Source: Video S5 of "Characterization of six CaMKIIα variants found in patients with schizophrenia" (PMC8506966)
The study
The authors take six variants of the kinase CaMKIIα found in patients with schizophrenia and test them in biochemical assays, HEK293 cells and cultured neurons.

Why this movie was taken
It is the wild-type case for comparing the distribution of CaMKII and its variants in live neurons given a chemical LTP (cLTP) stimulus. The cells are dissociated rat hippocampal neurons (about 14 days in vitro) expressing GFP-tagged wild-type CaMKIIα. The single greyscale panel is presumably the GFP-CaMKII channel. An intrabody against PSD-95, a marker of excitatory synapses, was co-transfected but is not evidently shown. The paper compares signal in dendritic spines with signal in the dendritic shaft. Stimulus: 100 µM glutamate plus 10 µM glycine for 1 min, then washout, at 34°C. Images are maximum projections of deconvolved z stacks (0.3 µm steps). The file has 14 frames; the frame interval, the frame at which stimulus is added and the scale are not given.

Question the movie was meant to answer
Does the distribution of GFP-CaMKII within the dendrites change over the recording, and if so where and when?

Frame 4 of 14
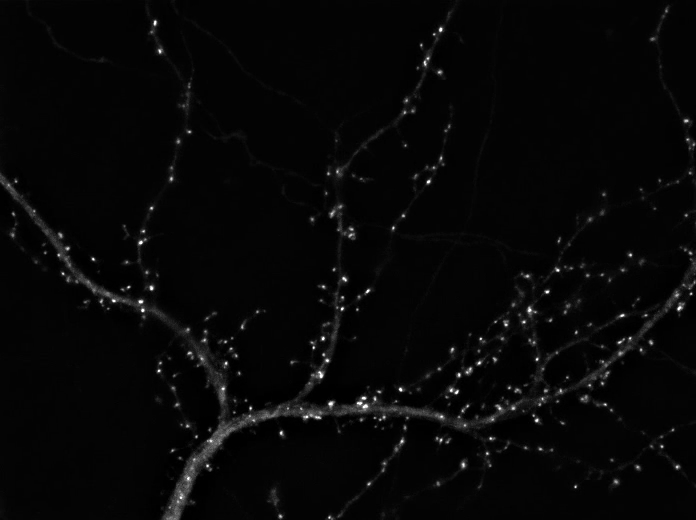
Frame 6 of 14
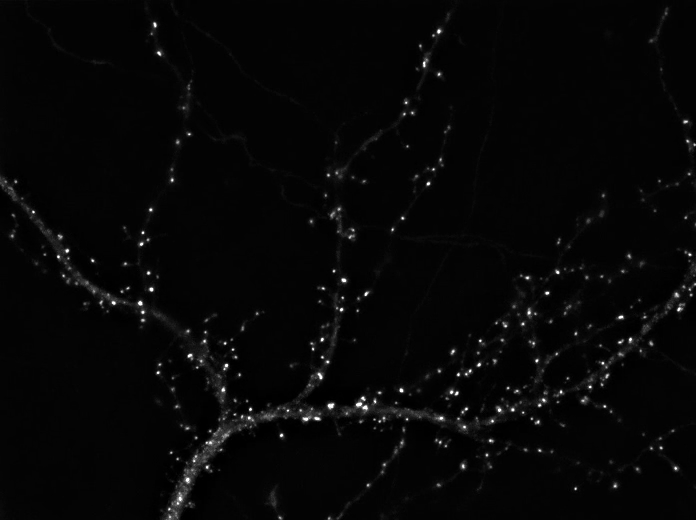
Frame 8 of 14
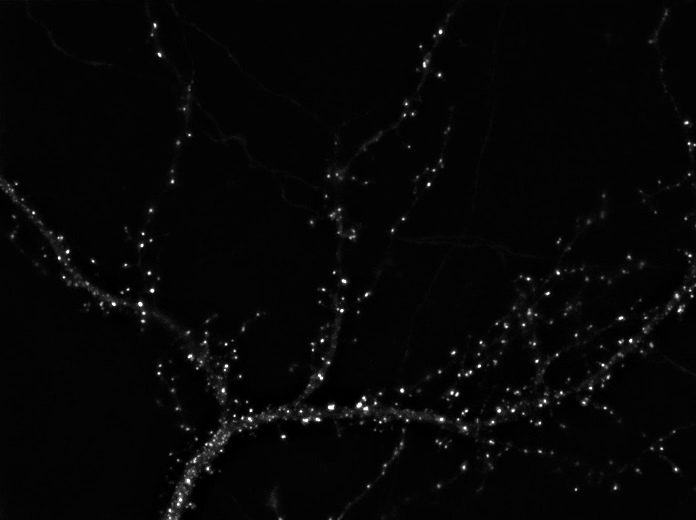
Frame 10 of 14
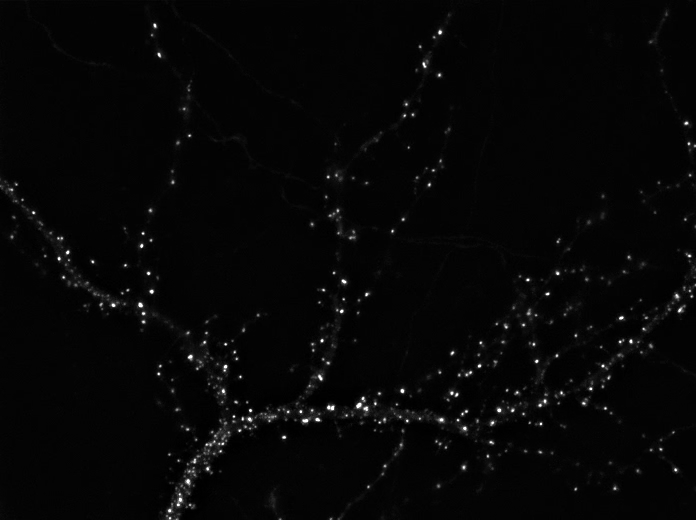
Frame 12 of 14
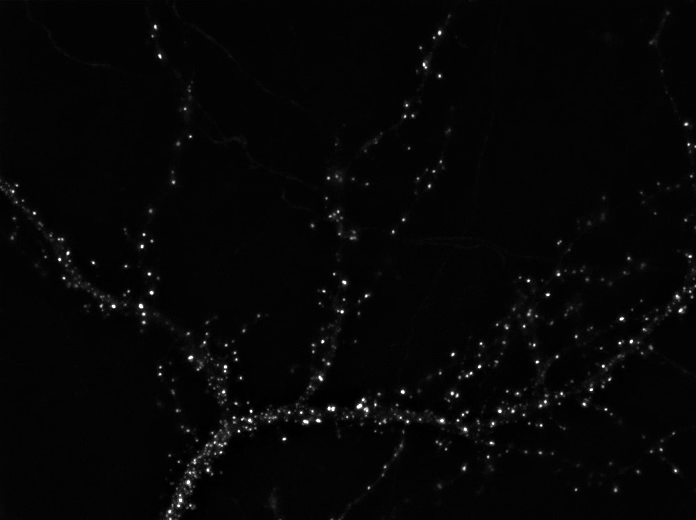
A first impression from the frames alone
Spine-to-shaft contrast rises with little sign of kinase moving into spines. Seen: most spine spots stop brightening by about frames 5-6, while smooth shaft signal keeps falling and shaft puncta sharpen. The notes record nearly equal proportional loss of total signal in thick dendrites and spiny branches. Inference: the shaft reserve is mostly trapped where it sits, so self-association may compete with delivery to synapses. A spine/shaft ratio using the smooth shaft signal could then score shaft clustering as translocation, which matters for comparing variants.

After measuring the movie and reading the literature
Enzyme clumps in branches; some spines gain it
In one neuron given a glutamate pulse, the enzyme CaMKII in 53 measured spines came to stand out about 2.7 times more against the smooth background of the branch but only about 1.2 to 1.5 times more against the whole branch, because the branch enzyme itself gathered into clumps while a minority of spines truly gained signal.

What is missing comes first. Whether shaft kinase is trapped, and whether clustering competes with delivery to spines, would need unclipped stacks, a volume marker, the PSD-95 channel and photoactivated kinase. None is available, so those parts are untested.

CaMKII is stored along dendrites and is thought to enter spines when synapses strengthen. In this wild-type movie the smooth shaft breaks into dots from frame 4. Strong shaft puncta, above three times the local mean, rise from 19 to 99, and puncta grow from 23% to 54% of shaft-core signal. Spine contrast against the smooth shaft rises in 51 of 53 spines, median 2.74.

Against the whole shaft, puncta included, the picture is mixed: 30 of 53 rise, 17 by more than half; the median is 1.23 (0.98-1.46), but the pooled value is 1.50 (1.14-1.97), unchanged when spines are chosen before the stimulus. A wider disc gives a median of 1.04. So the first reader is right that contrast greatly overstates spine gain, and wrong that there is little gain. Equal loss over coarse regions, 0.44 in thick dendrites and 0.43 in thin branches, hides variable spines.

The R396st movie, a kinase that the paper finds monomeric, fades similarly but its pooled spine/whole-shaft ratio is 1.04 (0.95-1.15), and it has no puncta above four times the local mean, against 63 in wild type. Weak puncta do increase there, from 42 to 72, and its clipped starting shaft weakens the comparison. One neuron of each kind was seen.

The best account is condensation in both compartments: established extra-synaptic clustering in the shaft, with real gain in a minority of spines, over probable bleaching. Sampled spines hold 14% of shaft-core signal, so their gain would draw only about 4-7% of it. But projections do not conserve mass: clumping inflates a toy shaft 1.5- to 1.9-fold, while the real shaft fell slightly more than axons. Larger export remains possible, and some puncta must be overlying spines.

The paper's ratio uses a line in the shaft. In my imitation, a line through puncta gives 1.19-1.32 at frames 5-6, and one avoiding them 1.42-1.71. The warning is thus conditional, and the failure of R396st to accumulate stands.

Fig 5A shows shaft puncta in wild type and P477H, without comment in the text read. The nearest paper, PMC8985225, already counts extra-synaptic clusters after glutamate and mentions a possible trade-off with spine enrichment. PMC8046365 makes inhibitory synapses an unlikely target. What remains is a single-neuron illustration of how the denominator changes the answer.

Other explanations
1. Translocation into spines is the main event and is under-measured: about 25%. For: pooled 1.50 (1.14-1.97), 17 of 53 spines >1.5, clipping of 14 spines, projection bias. Against: median only 1.23, 23 of 53 do not gain, wide-disc median 1.04.

2. Shaft puncta are mostly spines seen above or below the shaft, or excitatory shaft synapses: about 15%. For: projection; PSD-95 is not shown; some bright dots lie near spine bases. Against: many fine dots fill the thick trunk and strong puncta rise from 1 to 63. Some such contribution is almost certain and was not quantified.

3. Movement to inhibitory shaft synapses: about 5%. The same stimulus did not do this for endogenous CaMKII in PMC8046365 (n=14 neurons). Not tested here.

4. Bleaching, focus or display scaling alone: under 5%. R396st fades without strong puncta. Caution: its shaft is clipped at the start (837 of 14,379 core pixels), which lowers its apparent baseline and weakens it as a control.

5. Excitotoxic or unhealthy state as the setting: about 25%, compatible with the best explanation; no health marker.
(These overlap; they are not meant to sum to 100%.)

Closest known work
PMC8985225 (opened; same laboratory) is the nearest. Same: CaMKII in hippocampal neurons forms extra-synaptic clusters after glutamate, counted outside PSD-95 masks, together with enrichment at excitatory synapses; it notes that higher spine enrichment of CaMKII beta in alpha-knockout neurons could be an indirect effect of lower extra-synaptic clustering, close to the competition idea. It cites Hudmon, Dosemeci and Vest for clustering under ischemic conditions. Differs: excitotoxic framing, and no comparison over time of spine signal with smooth versus whole shaft.

PMC8046365 (opened): same 1 min cLTP stimulus and shaft-line denominator; movement to excitatory but not inhibitory synapses.

PMC7110642, PMC4672205, PMC11233660: search results only, not opened.

Left as new: only that, in one wild-type movie under the paper's 1 min cLTP stimulus, smooth-shaft and whole-shaft denominators give gains of 2.7-3.1 and 1.2-1.5 in the same 53 spines.

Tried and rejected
First spine set (34 spines, clipped ones excluded) was biased against gaining spines: median 1.13, interval 0.91-1.34; replaced by all 53. Sub-pixel registration blurred all frames but the reference and gave a false frame-7 jump; replaced by integer shifts. Spines picked from all frames could favour gainers; picking from frames 1-3 or from late frames gave the same pooled 1.50. Bleach correction from dim axons was too noisy (0.47-0.58). A mass budget was dropped because the projection does not conserve mass. My earlier draft's 'only modest gain' was too strong once locally weighted pooling was done. Searches for a paper treating shaft clustering as a bias of the spine/shaft ratio found none.

